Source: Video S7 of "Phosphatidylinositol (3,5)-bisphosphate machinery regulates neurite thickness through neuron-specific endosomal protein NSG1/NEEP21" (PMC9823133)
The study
The authors block or perturb synthesis of the signalling lipid PtdIns(3,5)P2, made by the kinase PIKfyve, in neuronal cells, and examine neurite shape and the trafficking of NSG1, a neuron-specific membrane protein.

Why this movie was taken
It is one of three matching movies (DMSO control, YM201636, apilimod) following NSG1 together with an early endosome marker. Live CAD cells, a mouse catecholaminergic neuronal line, were transfected with mCherry-NSG1 (red) and GFP-EEA1 (green, early endosomes), differentiated for 24 h by serum withdrawal, and treated with 1 µM apilimod, a PIKfyve inhibitor. Yellow means red and green overlap. Single panel, confocal microscope; one frame per 30 s, printed clock 00:00 to 07:00 (min:s). The methods say inhibitor imaging started 30 min after drug addition, so 00:00 is not the moment of addition. Scale bar 5 µm.

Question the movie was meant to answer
With PIKfyve inhibited, what do NSG1 vesicles look like, how do they behave, and how do they relate to EEA1-positive endosomes?

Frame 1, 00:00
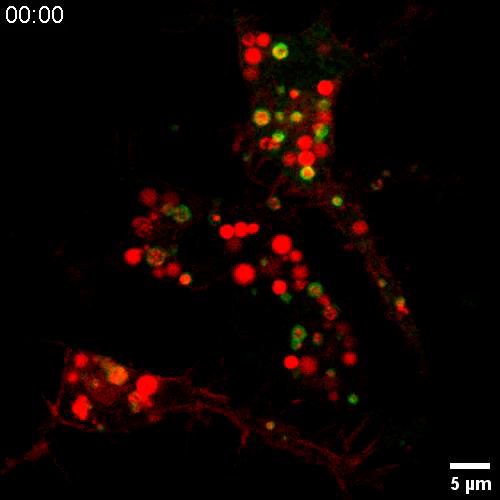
These differentiated CAD cells sort membrane proteins through endosomes, and with PIKfyve inhibited for at least 30 minutes that system is already swollen. In neurons, NSG1 passes rapidly from the cell surface through early and late endosomes to lysosomes, with a half-life under two hours (PMC5585371). EEA1 binds the cytosolic face of early endosomes through PtdIns3P and Rab5. PIKfyve converts PtdIns3P to PtdIns(3,5)P2; in other cells, losing that lipid impairs fission, recycling and lysosomal ion and water balance, so compartments enlarge.

NSG1 sits in round bodies mostly about 1 to 2.5 µm across, crowding the cell bodies and extending into a process. In the study's DMSO control, NSG1 puncta are about 0.8 µm across and mostly separate from EEA1. Two main classes stand out here. Many bodies are filled with NSG1 and lack EEA1; they are probably late endosomes or lysosomes, since the same study reports NSG1 with the late-compartment channel TRPML1, though no marker here proves it. Others wear an EEA1 coat around NSG1, which in the larger ones appears as an inner ring or patches. As NSG1 is mostly a type II protein and an N-terminal mCherry would face the cytosol, filled interiors suggest NSG1 packed into intralumenal vesicles, although blur and saturation could fill a small ring. Faint NSG1 also outlines the neurites of the lower cell, so some remains at or near the surface.

The movie now tests whether these compartments move, fuse, divide or exchange EEA1.

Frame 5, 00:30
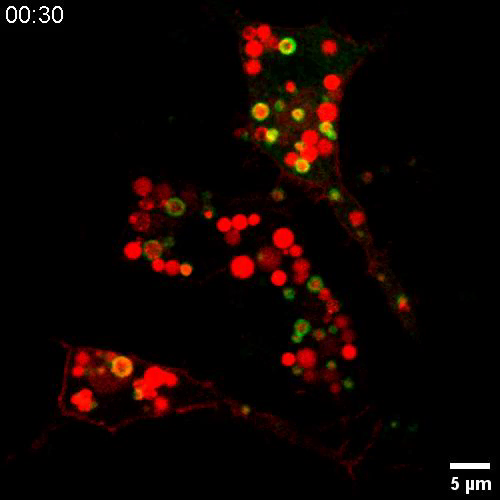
The swollen compartments mostly hold their place and identity over these 30 seconds. The row of three NSG1 bodies in the middle of the field keeps the same neighbours, as do the EEA1-coated bodies around them, and touching bodies remain separate. I see no clear fusion, division or gain or loss of EEA1. Small early endosomes can move several micrometres in this time, so crowding and large size probably hold these bodies back.

Focus appears to have shifted: the lower cell's fine neurite branches fade while thin NSG1 outlines of the cell bodies sharpen. Bodies that brighten or seem larger therefore need not have gained cargo or grown. The new plane supports a plasma-membrane pool of NSG1. In the lower cell, a body about 2.5 µm across now resolves into a rim carrying both NSG1 and EEA1 around an NSG1 core. Some NSG1 thus sits at the limiting membrane and some inside, probably on intralumenal vesicles.

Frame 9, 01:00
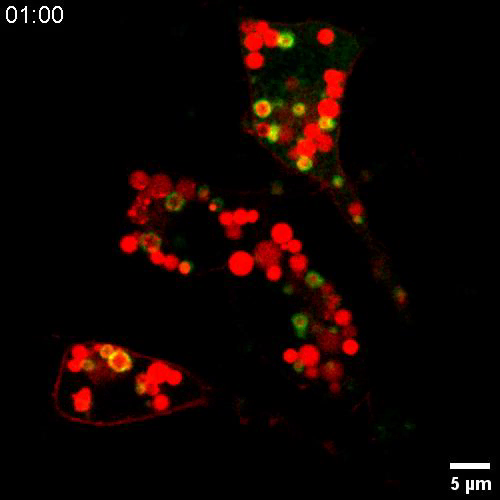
The swollen compartments still keep their places and marker identities. The row of three NSG1 bodies and the largest one in the middle cell have the same neighbours, apart from a slight shared drift. Bodies in contact have not visibly merged, so touching alone does not lead to rapid fusion here.

The focal plane has moved again: the lower cell's membrane NSG1 now forms a nearly closed outline while its neurite drops from view. The second EEA1-coated body now clear beside that cell's large one therefore probably came into focus rather than forming.

Two coated bodies in the middle cell show NSG1 and EEA1 in uneven patches around their rims, suggesting that an enlarged endosome's membrane is not uniform. Lower in that cell, a small EEA1 body that touched a larger ring now looks like a short tail on it. This could be docking, early fusion or a tubule, but overlap in the new plane would look the same.

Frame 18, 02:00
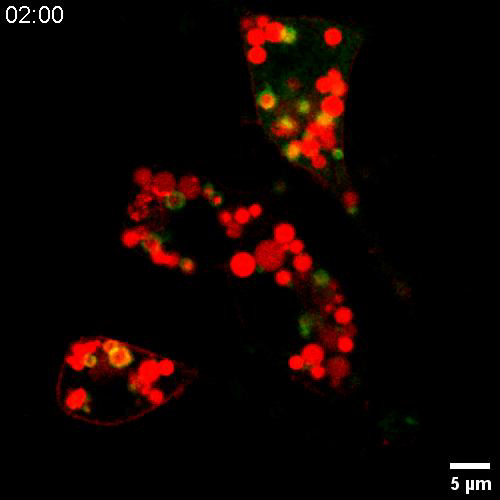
Although the compartments are swollen, transport still runs, so PIKfyve inhibition has not frozen traffic. In the upper cell, a small EEA1 body appears to travel from the neck of the process about 3.5 µm into the cell body over the minute, if it is the same body at each time point, and ends beside the large NSG1 cluster at the cell's base. Behind it, a paired NSG1 and EEA1 body shifts about 1 µm the same way, its two parts still together. Dynein on microtubules could drive this inward movement, although motors are not labelled.

The row of three NSG1 bodies in the middle cell changes much less. Gaps open between 01:30 and 02:00, but the centres spread by only about 0.2 to 0.3 µm and the left-hand body dims and shrinks, so part of the loosening is a focus effect. The bodies remain separate, each probably with its own membrane, which agrees with the earlier reading that contact is not fusion.

The NSG1 cluster at the base of the upper cell also rearranges. Its EEA1 rims blur with another focus shift, so apparent merging there is not evidence of fusion. The possible tail in the middle cell remains unresolved.

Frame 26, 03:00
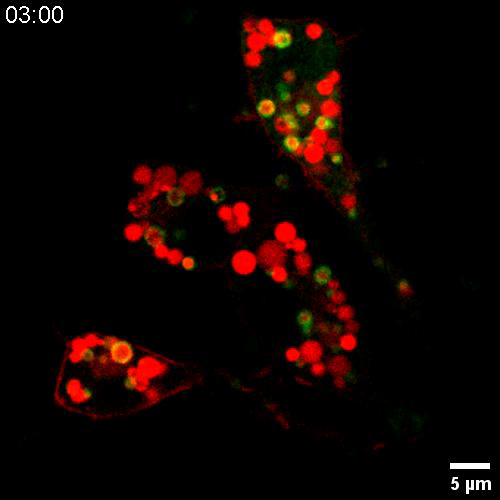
The swollen compartments can regroup without merging. In the middle cell, the right-hand member of the row of three NSG1 bodies swings about 1 µm between 02:30 and 03:00, coming to lie beneath the middle one and against the dimmer body that had hung below the row from the start. All four remain countable, so contact alone has not led to fusion so far, and the bodies are perhaps held together by tethers or a shared cytoskeletal track.

In the upper cell, several blurred double-labelled bodies now resolve into EEA1 rims around NSG1. Focus has moved again, bringing spiky membrane projections and neurite fragments into view, so these coats were probably already there. This cell also narrows at its broad end as an NSG1 body there shifts about 2.5 µm inward; retraction or the new plane could explain that narrowing.

The lower cell's second coated body fades beside the large one, which does not clearly enlarge, so defocus is likelier than fusion. The middle cell's EEA1 tail persists, making chance overlap less likely, but docking and tubulation remain possible.

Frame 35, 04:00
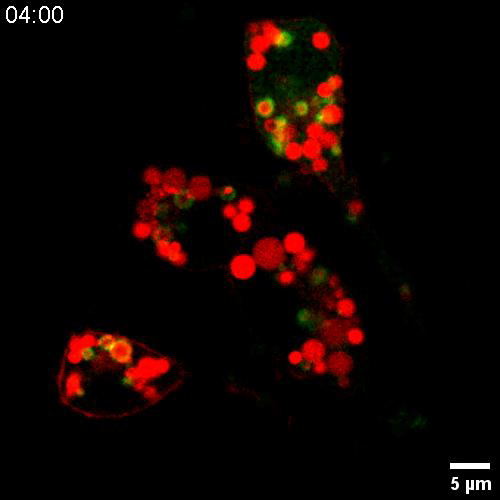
The four-body cluster in the middle cell now gives the best fusion candidate so far. By 03:30 only three bodies are countable: the dim lower body is gone and the bright one that had swung against it is larger, about 1.9 to 2.3 µm across at 03:30 and 04:00. That is roughly the size two such bodies would make together, and bright NSG1 now fills the place where the dim body lay. Two bodies may have merged and mixed contents, although one could instead have slipped behind the other.

Another body also vanishes as a separate object. The EEA1-coated NSG1 body, about 1 µm across, that sat at the free end of the left-hand chain until 03:00 is missing at 03:30, while the chain compacts; at 04:00 a faint EEA1 patch lies over the chain. It probably moved above or below its neighbours, but fusion or loss of EEA1 is not excluded.

Beside the cluster, an NSG1 spot changes position around an EEA1 rim in each frame. It could be a membrane domain, intralumenal cargo or a docked vesicle, or the endosome may be rotating; either way, the association is dynamic.

The largest dim NSG1 body measures about 4 µm, beyond my first size range. Its even, weak signal suggests diluted cargo in a swollen lumen, although its apparent growth may reflect focus. In the lower cell, the second coated body returns beside the large one, supporting defocus over fusion there. The EEA1 tail blurs and remains unresolved.

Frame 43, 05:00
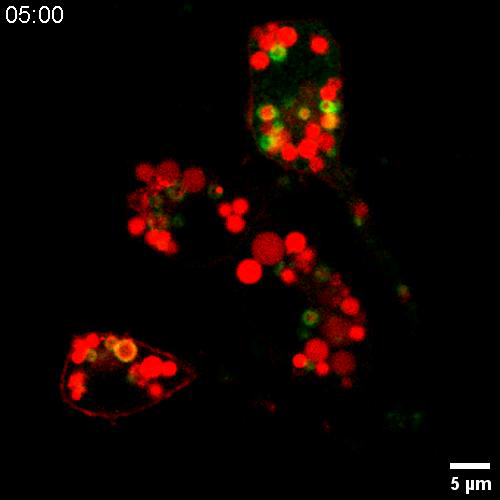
Most swollen compartments stay stable over this minute, but the left-hand group begins to shift. In the middle cell, the compacted cluster still shows three NSG1 bodies at both 04:30 and 05:00, through a clear focus change. A fourth body hidden by depth becomes less likely, so fusion gains support, though the merger itself was not seen. The largest dim body stays near 4 µm, giving no evidence of continued growth. Between 04:30 and 05:00 the left-hand bodies move together by about 0.6 to 1.2 µm, while the three-body cluster shifts only about 0.4 µm; their shared motion suggests displaced cytoplasm rather than separate transport of each body.

At 04:30, EEA1 rims in that cell enclose discrete NSG1 spots, consistent with cargo sorted into intralumenal clusters. The mobile NSG1 spot sits at the edge of a faint, out-of-plane EEA1 signal at 04:30 and about 0.4 µm from the ring's centre at 05:00, within the coat's outline of roughly 0.7 µm radius. A membrane domain or intralumenal cargo fits this better than a vesicle docked outside. The supposed EEA1 tail now looks like a small separate body beneath the ring, its centre just over 2 µm from the ring's by 05:00 compared with about 1.5 µm at the start, making docking likelier than tubulation.

In the upper cell, an EEA1 ring at the broad end shifts almost 2 µm inward as a large NSG1 body appears in its former place. This looks like rearrangement or focus, not EEA1 loss. The lower cell's neurite shows only at 04:30, so it has not retracted.

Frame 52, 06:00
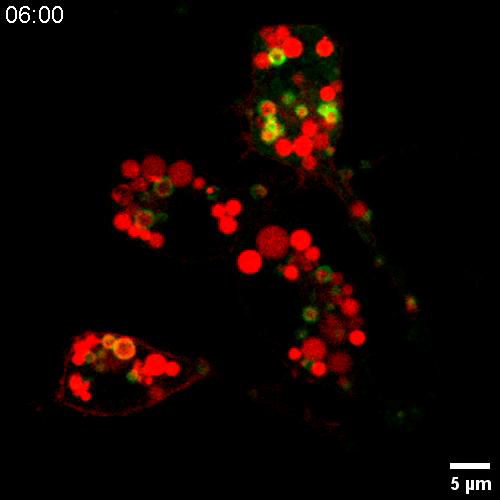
The swollen compartments are still transported, including large ones carrying both markers. A body about 1.5 µm across with NSG1 and EEA1, which had stayed near the upper cell's base, travels about 3 µm toward the middle cluster, faster in the second half-minute. It lies on a thin NSG1 line continuous with the edge of the left-hand middle cell, so it probably belongs to that cell and is moving inward, toward its main group of endosomes. In the upper cell's process, a double-labelled pair shifts about 1.7 µm outward while the body nearer the soma stays put. Microtubule motors could drive both, though drift of the process could contribute.

Across the middle field, the left-hand bodies move a further 1.4 to 1.9 µm outward together, widening the gap from the largest body. Such coordinated motion suggests displaced cytoplasm, or that my "middle cell" is actually two neighbours around separate nuclei.

The small EEA1 body that once looked like a tail now sits clear of its ring, with centres about 2.7 µm apart by 05:30, and lies against a large NSG1 body. As it had its own rim at 00:30, this is more likely undocking than fission.

The mobile NSG1 spot switches to the opposite side of its EEA1 rim, again indicating a dynamic association. The compact cluster still shows three bodies, consistent with earlier fusion. Newly crisp EEA1 rims in the upper cell accompany a focus shift, so recruitment is not shown.

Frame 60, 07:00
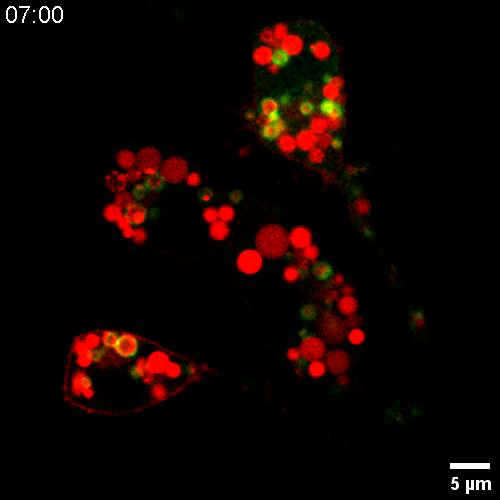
The swollen compartments end the movie still mobile, with their marker identities largely intact. What I called the "middle cell" is more likely two neighbours: the left-hand bodies move roughly another 1 to 1.6 µm outward, the three-body cluster shifts about 1.2 µm with the same trend, and the largest body and its group hardly move. Thin NSG1 membrane lines around the left-hand group suggest that the three-body cluster belongs to that cell.

The double-labelled traveller advances about 3 µm more, partly with that drift. In the upper cell's process, the distal pair moves about 2 µm outward, almost all in the first half-minute. Such stop-and-go motion favours motor transport, though neurite movement could contribute.

The mobile NSG1 spot now lies just inside the lower part of its EEA1 rim, still within the coat's outline, which favours intralumenal cargo or a membrane domain. In the left-hand group, a bright NSG1 body about 1 µm across newly overlaps one EEA1 ring at 07:00; docking, capture or a change of plane could explain it. The EEA1-negative ring nearby keeps discrete NSG1 spots, as it has since the start, so NSG1 can stay unevenly distributed on one swollen compartment for minutes.

The lower cell's two coated bodies remain separate. No clear fission or EEA1 exchange appears. The DMSO control shows small NSG1 puncta mostly apart from EEA1, so the swelling and the loading of EEA1 endosomes with NSG1 fit PIKfyve inhibition; stalled maturation remains an inference.

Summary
CAD cells carry NSG1 through endosomes; in neurons most of it moves quickly to lysosomes (PMC5585371). EEA1 marks early endosomes by binding PtdIns3P and Rab5, and PIKfyve converts PtdIns3P to PtdIns(3,5)P2. In other cells, blocking this step swells endosomes and lysosomes by impairing fission, membrane retrieval and ion and water balance.

Here the compartments are already swollen at 00:00, and most keep their identity to 07:00. Bodies in contact mostly stay separate. In the middle, a row of three NSG1 bodies with a dimmer fourth beneath folds into a compact cluster by 03:00. Only three bodies are countable from 03:30 onward, and one has enlarged, so fusion is likely but was not seen directly. An EEA1-coated body at the end of the left-hand chain also disappears as a separate object after 03:00, perhaps by moving out of plane. Transport continues: a small EEA1 body moves about 3.5 µm into the upper cell (01:00–02:00), and a double-labelled body, almost still from 01:00 to 05:00, travels about 6 µm by 07:00, partly with cytoplasmic drift. An EEA1 body docked on a larger ring separates from it between about 04:30 and 05:30. NSG1 also outlines the cells, so a surface or near-surface pool persists. Repeated focus shifts explain many apparent gains and losses. The "middle cell" is probably two neighbours.

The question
Largely answered by comparison with the companion movies. NSG1 occupies round bodies about 1–4 µm across (median about 1.5–2 µm), either filled or ring-like, whereas NSG1 puncta in the DMSO control are about 0.8 µm. In the companion apilimod movie without EEA1, small NSG1 puncta enlarge over 24 min. About 65–80% of the EEA1-positive area carries NSG1 here, against about 5–30% in DMSO and 40–57% with YM201636, depending on threshold. Crowding explains part of this, but the overlap still clearly exceeds chance here and with YM201636, and barely does so in DMSO. EEA1 endosomes therefore appear to accumulate NSG1 when PIKfyve is inhibited. The reverse does not hold: only about 10% of NSG1 area carries EEA1 in all three conditions, so most NSG1 is in EEA1-negative bodies, probably late endosomes or lysosomes, although no marker here proves it.

Most bodies move little, but some regroup or travel. I saw no clear fission or EEA1 exchange, and only one likely fusion. One field per condition, overexpressed markers, saturation and single-plane imaging limit the answer.

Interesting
1. An NSG1 spot repeatedly changes position around one EEA1 rim through the whole movie. Its centre stays about 0.2–0.5 µm from the centre of the EEA1 signal, usually within the coat's outline, so intralumenal cargo tumbling in a fluid lumen or a membrane domain is likelier than a vesicle docked outside. The movement is fairly certain; the location is not. Fast 3D super-resolution or correlative electron microscopy would distinguish these.

2. Several of the largest bodies carry dim, even NSG1 signal (05:00, 07:00), although a saturated body about 3 µm across stays bright. Water entry may dilute cargo, or proteolysis may remove it. Confidence is moderate for the pattern and low for the cause. Unsaturated z-stacks could compare volume with total signal, adding LAMP1, pH and protease probes.

3. The upper cell shows more diffuse EEA1 and relatively more coated bodies than its neighbours. GFP-EEA1 dose may influence coating or tethering, rather than cells differing in endosome maturation. Confidence is low. Endogenously tagged EEA1, or scoring rims against expression level, would test this.

